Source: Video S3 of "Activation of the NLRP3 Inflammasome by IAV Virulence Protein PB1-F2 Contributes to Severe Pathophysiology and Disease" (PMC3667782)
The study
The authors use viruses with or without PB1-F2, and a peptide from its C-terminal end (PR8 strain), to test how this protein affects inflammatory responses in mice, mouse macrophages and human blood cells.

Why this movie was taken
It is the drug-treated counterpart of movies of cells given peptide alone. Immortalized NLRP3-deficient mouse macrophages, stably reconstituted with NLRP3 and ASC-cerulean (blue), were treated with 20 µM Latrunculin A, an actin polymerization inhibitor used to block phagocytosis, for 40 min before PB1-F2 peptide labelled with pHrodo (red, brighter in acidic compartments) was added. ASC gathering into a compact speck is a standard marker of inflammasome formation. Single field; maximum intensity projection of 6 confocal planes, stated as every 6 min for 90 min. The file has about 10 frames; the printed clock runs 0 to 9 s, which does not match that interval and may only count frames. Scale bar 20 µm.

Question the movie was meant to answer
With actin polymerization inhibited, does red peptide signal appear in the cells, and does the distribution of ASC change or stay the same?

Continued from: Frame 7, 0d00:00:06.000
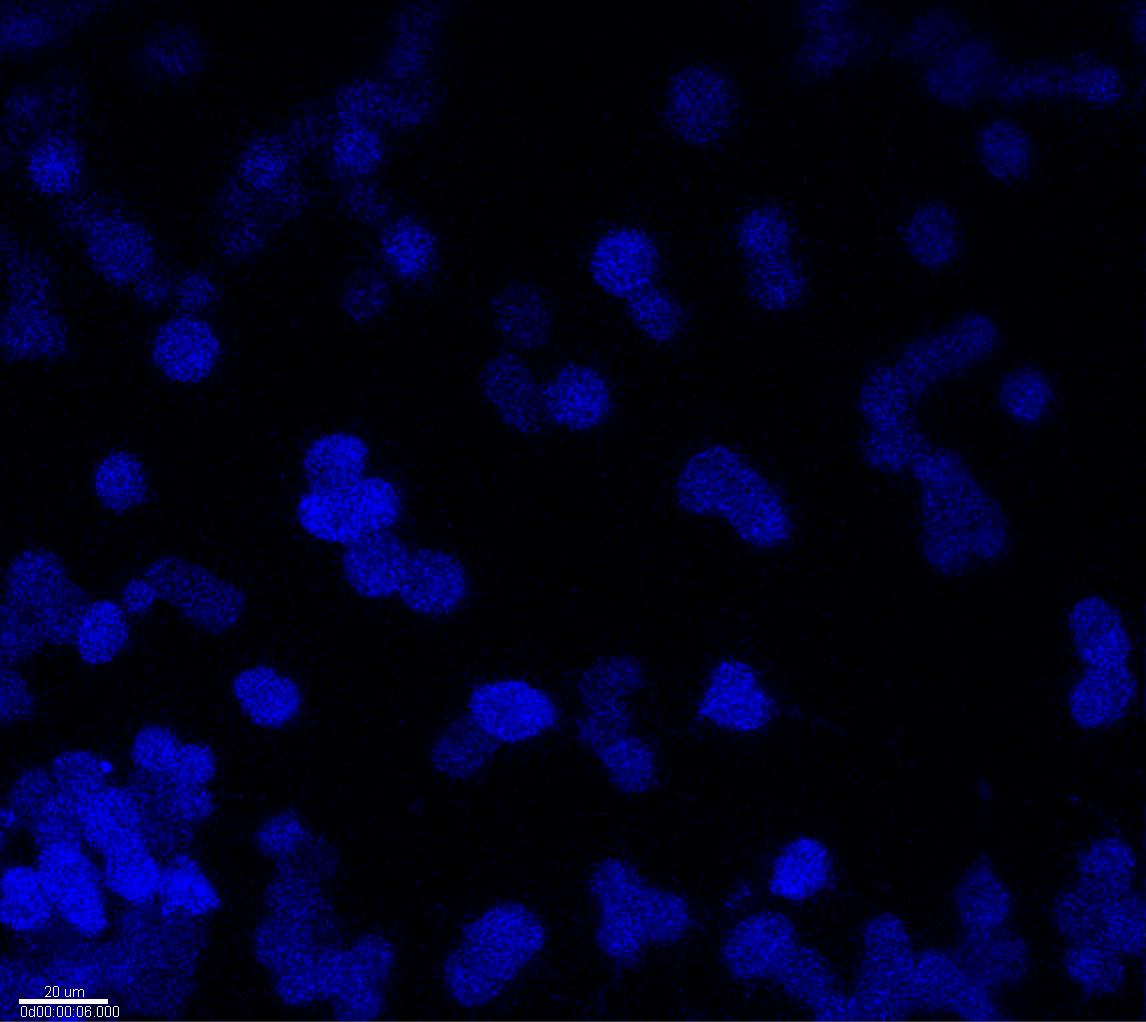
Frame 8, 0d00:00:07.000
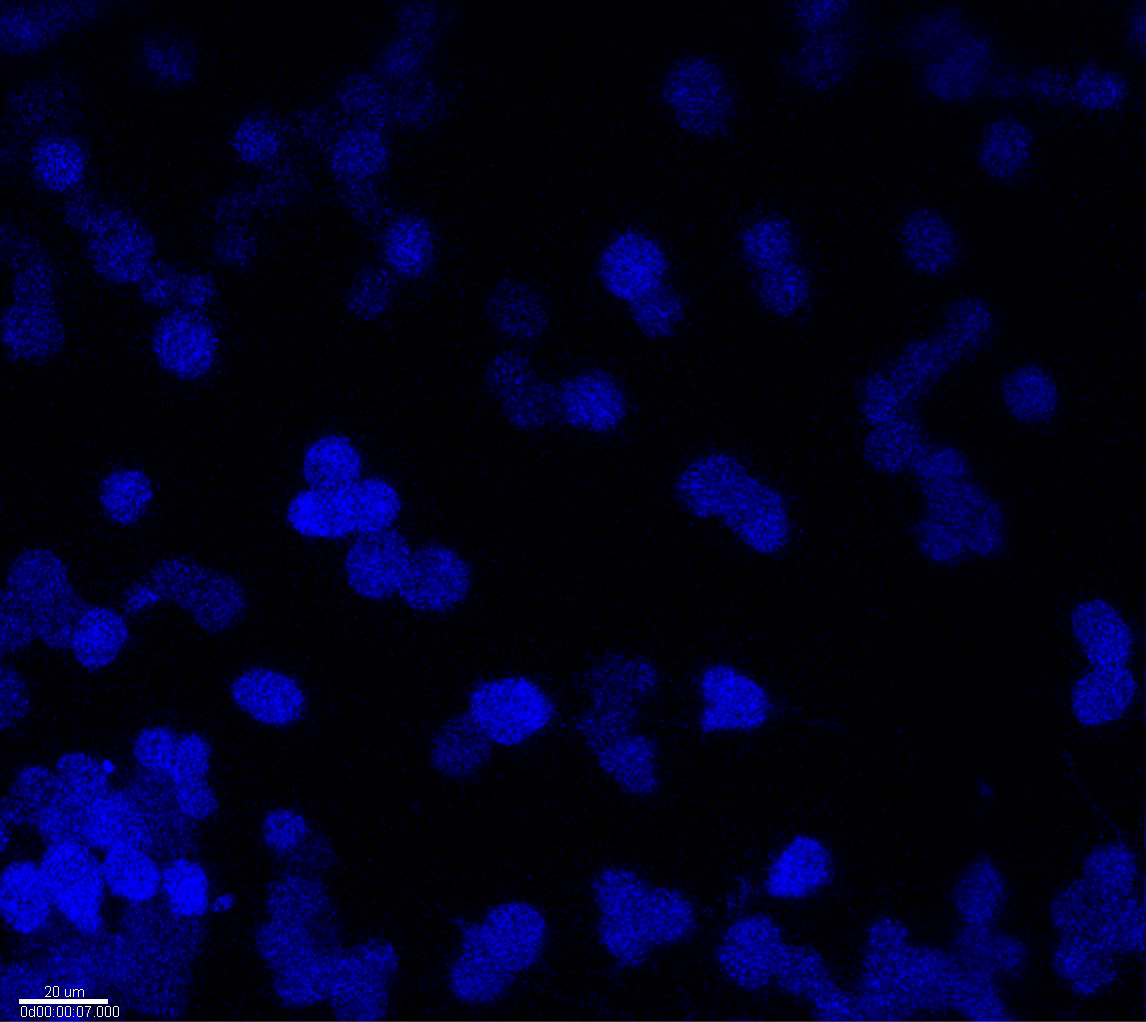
The macrophages still keep ASC dispersed, with no cell exchanging its diffuse pool for a speck and pHrodo still undetectable, at about 42 min by the stated interval or nearer 70 if the frames span 90 min.

One bright cell at the border of the dense cluster changes shape: its pointed outer edge disappears, the body becomes narrower, and a small ASC-containing body now lies just beyond it. It is roughly 3–4 µm and irregular. Size alone does not exclude assembled ASC, because in a companion peptide-only movie a collapsing cell leaves a compact bright body of about 5 µm; but that cell loses its diffuse pool, whereas the one here stays evenly filled. The body is probably cytoplasm left in a retracting process or a pinched-off bleb, perhaps still joined by a thread too thin to see; drifting debris is also possible.

The angular cell keeps its corners and its thin process. Near the lower right edge of the field, the neighbouring process straightens and now reaches about 20 µm, against roughly 12 µm before. Such lengthening with actin polymerization blocked would suit a microtubule-supported arm, or an existing fibre turning into the imaged depth. The faint patch at the cut-off edge of the cluster does not persist as a compact structure, so it was probably not a speck.

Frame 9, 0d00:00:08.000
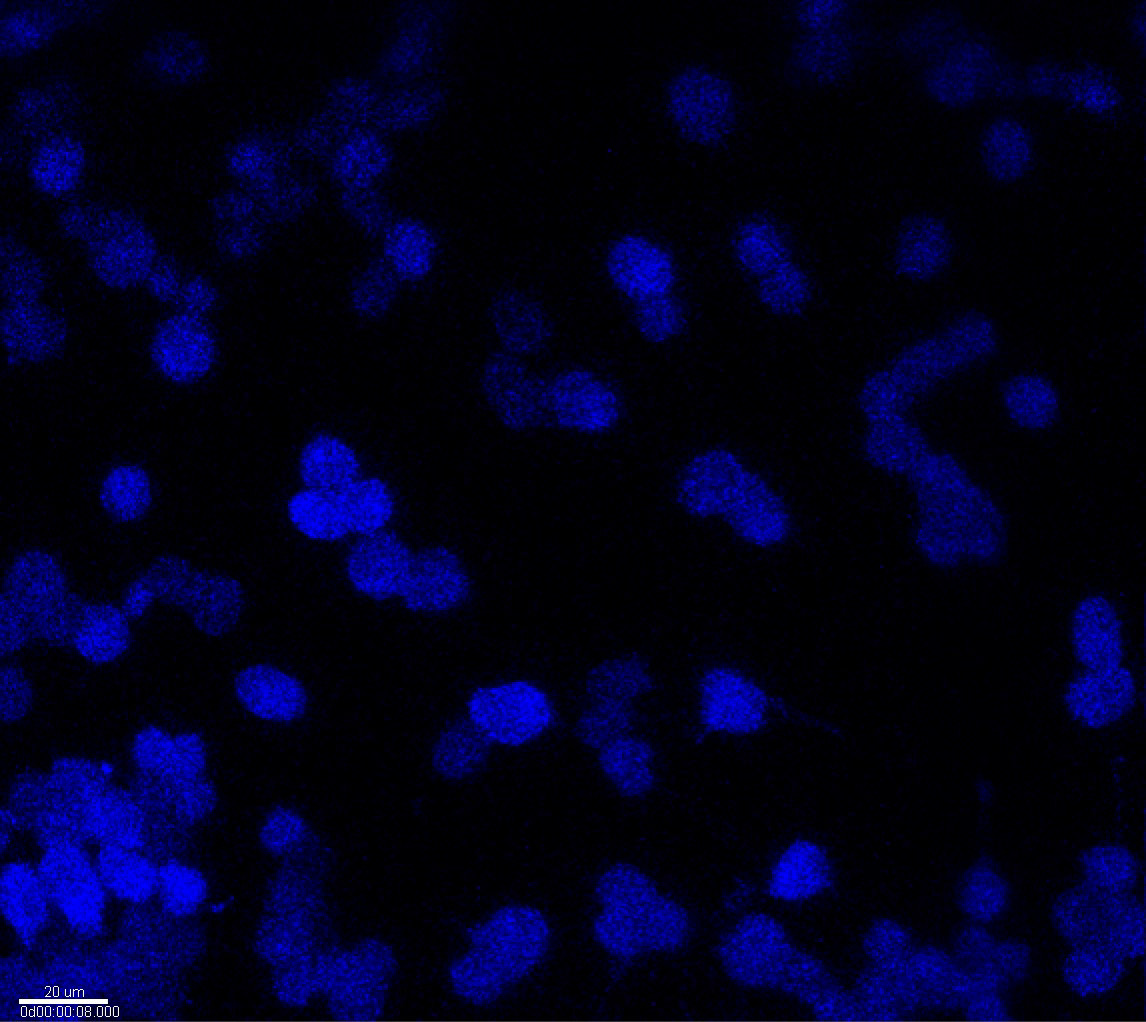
The macrophages still hold ASC dispersed: the brightest cells stay evenly filled and no new speck drains a diffuse pool. pHrodo remains undetectable at about 48 min by the stated interval, or nearer 80 if the frames span 90. This continues to fit blocked uptake, though peptide bound outside or in neutral compartments would be dim.

Thin processes clearly survive in some cells. The angular cell below the centre hardly moves and keeps much of its shape while its process shows more distinctly. Near the lower right, a dim cell rounds up, and the very faint thread joining it to a tiny ASC-containing dot about 13 µm beyond its edge becomes clearer. The dot has held its place since early in the movie, so it is probably the tip or a swelling of a long attached process, perhaps held by microtubules, rather than a speck. The long process at the field's edge swings upright and looks beaded, as a flexible fibre attached mainly at its base would.

The small body beside the dense cluster shrinks and flattens while its neighbour rounds up, with ASC still diffuse. A compact speck would be expected to keep its shape, so a cytoplasmic remnant or debris remains likelier.

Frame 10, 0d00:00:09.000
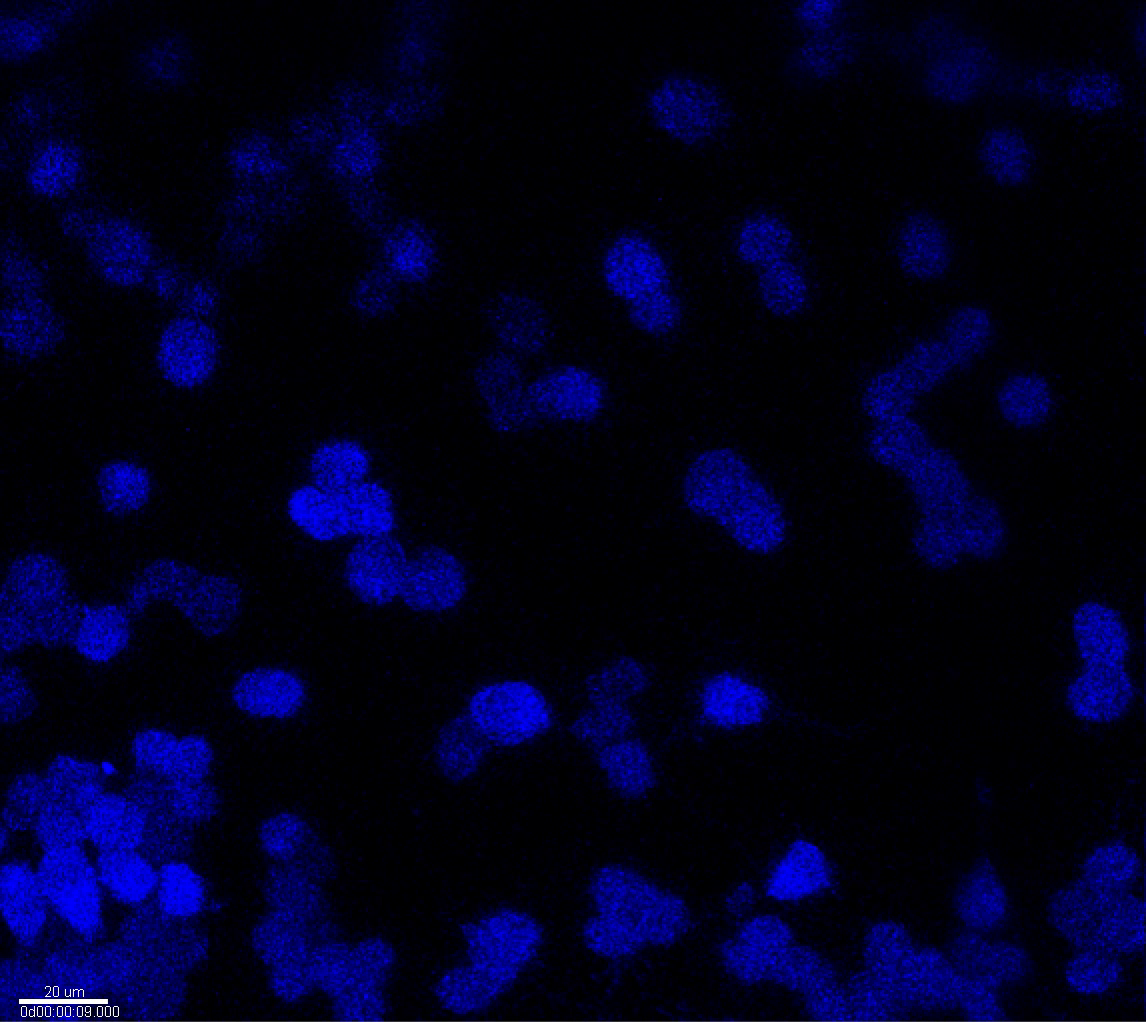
The macrophages end the movie with their inflammasome adaptor still unassembled: ASC-cerulean fills the cell bodies diffusely, with no new speck and no drained pool. pHrodo is never detectable, through about 54 min at the stated interval or about 90 if the frames span the full period. In both companion peptide-only movies many cells carry bright pHrodo puncta by the tenth frame. The contrast is consistent with actin-dependent uptake being needed for peptide to reach acidic compartments and trigger ASC assembly. This movie cannot show that peptide reached the cells or that they could still respond to another stimulus. In human THP-1 cells, a related drug, latrunculin B, raised IL-1β release after ATP or nigericin (PMC4949445), so actin loss need not disable NLRP3 itself.

The small body beside the dense cluster fades almost completely while its neighbour stays bright, so a stable speck is still less likely, though focus may contribute. The old bright spot persists at the same cell edge.

Cells still deform: the angular cell becomes a smaller oval with its process still attached, a two-lobed body near the bottom spreads its lobes apart, and the dim cell at lower right draws out toward its thin process, probably still tethered. The long process at the field's edge breaks up into faint fragments or leaves focus. ASC stays dispersed in all of them.

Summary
In these macrophages, ASC waits as a soluble adaptor. From other work, activated NLRP3 makes it polymerize, usually into one speck per cell that drains the diffuse pool and recruits caspase-1. Phagocytosed particles often trigger this, and latrunculin should block their actin-driven engulfment. From clock 0 to 9 s (about 54 min at the stated interval, or 90 if the frames span the full period), ASC-cerulean stays diffuse in every cell that can be followed, and pHrodo never becomes detectable. The one compact bright spot, about 2.4 µm across at the edge of the dense cluster, is present from 0 s and persists to 9 s, so it is no response to acidified peptide.

The cells are mostly rounded but not static. An isolated bright cell swings about 6 µm away at 1 s and back at 2 s, when it looks two-lobed; it is angular at 5–8 s and a smaller oval by 9 s, with ASC diffuse throughout. No followed cell is seen to burst or abruptly lose its ASC signal, so pyroptotic lysis is not evident.

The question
No red peptide signal appears in the cells, and the distribution of ASC stays the same: diffuse from 0 to 9 s, with no convincing new speck. All ten frames show this; comparing 0 s with 9 s is enough. The descriptive answer is clear for this field, within detection limits.

The companion peptide-only movies make the negative informative. There, pHrodo puncta appear in several cells by the fifth frame and in many by the tenth, and in one cell the ASC pool collapses by the twelfth frame into a compact body of about 5 µm. That collapse comes slightly beyond this movie's ten frames, so the missing uptake is stronger evidence than the missing specks. Matching display settings and frame intervals are also assumed.

The causal answer is therefore partial but favourable: peptide probably needs actin-dependent uptake to reach acidic compartments and trigger ASC assembly. This movie has no proof that peptide reached the cells, and no test that they could still form specks. In THP-1 cells, latrunculin B raised IL-1β release after ATP or nigericin (PMC4949445), so actin loss need not disable NLRP3. pHrodo would also miss surface-bound peptide or peptide in neutral compartments.

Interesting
First, some cells keep changing shape despite latrunculin, notably the isolated bright cell (1–9 s). Residual cortical contractility is possible, but passive turning of loosely attached cells is equally so; the cause is uncertain. Imaging a live actin reporter with and without a myosin inhibitor, and tracking the substrate contacts, could separate these.

Second, thin processes persist or appear. The isolated cell shows one at 0 s and again, along nearly the same line, at 5–9 s; a dim lower-right cell is joined to a dot by a faint thread from early on; and a cell at the field's edge shows one that measures about 12 µm at 6 s and 20 µm at 7 s, swings at 8 s and fragments at 9 s. Microtubules may support them, or they may be retraction fibres moving in and out of the imaged depth. Their presence is fairly certain, their support a guess. Labelling tubulin and adding nocodazole would test it.

Third, the old bright spot persists without its neighbours losing diffuse ASC. It could be a speck released by a cell that died earlier, or debris; the peptide-only wide field also contains compact bright bodies at its start. Confidence is low. Antibody to ASC on unpermeabilized cells, plus a membrane dye, would show whether it is ASC and extracellular.

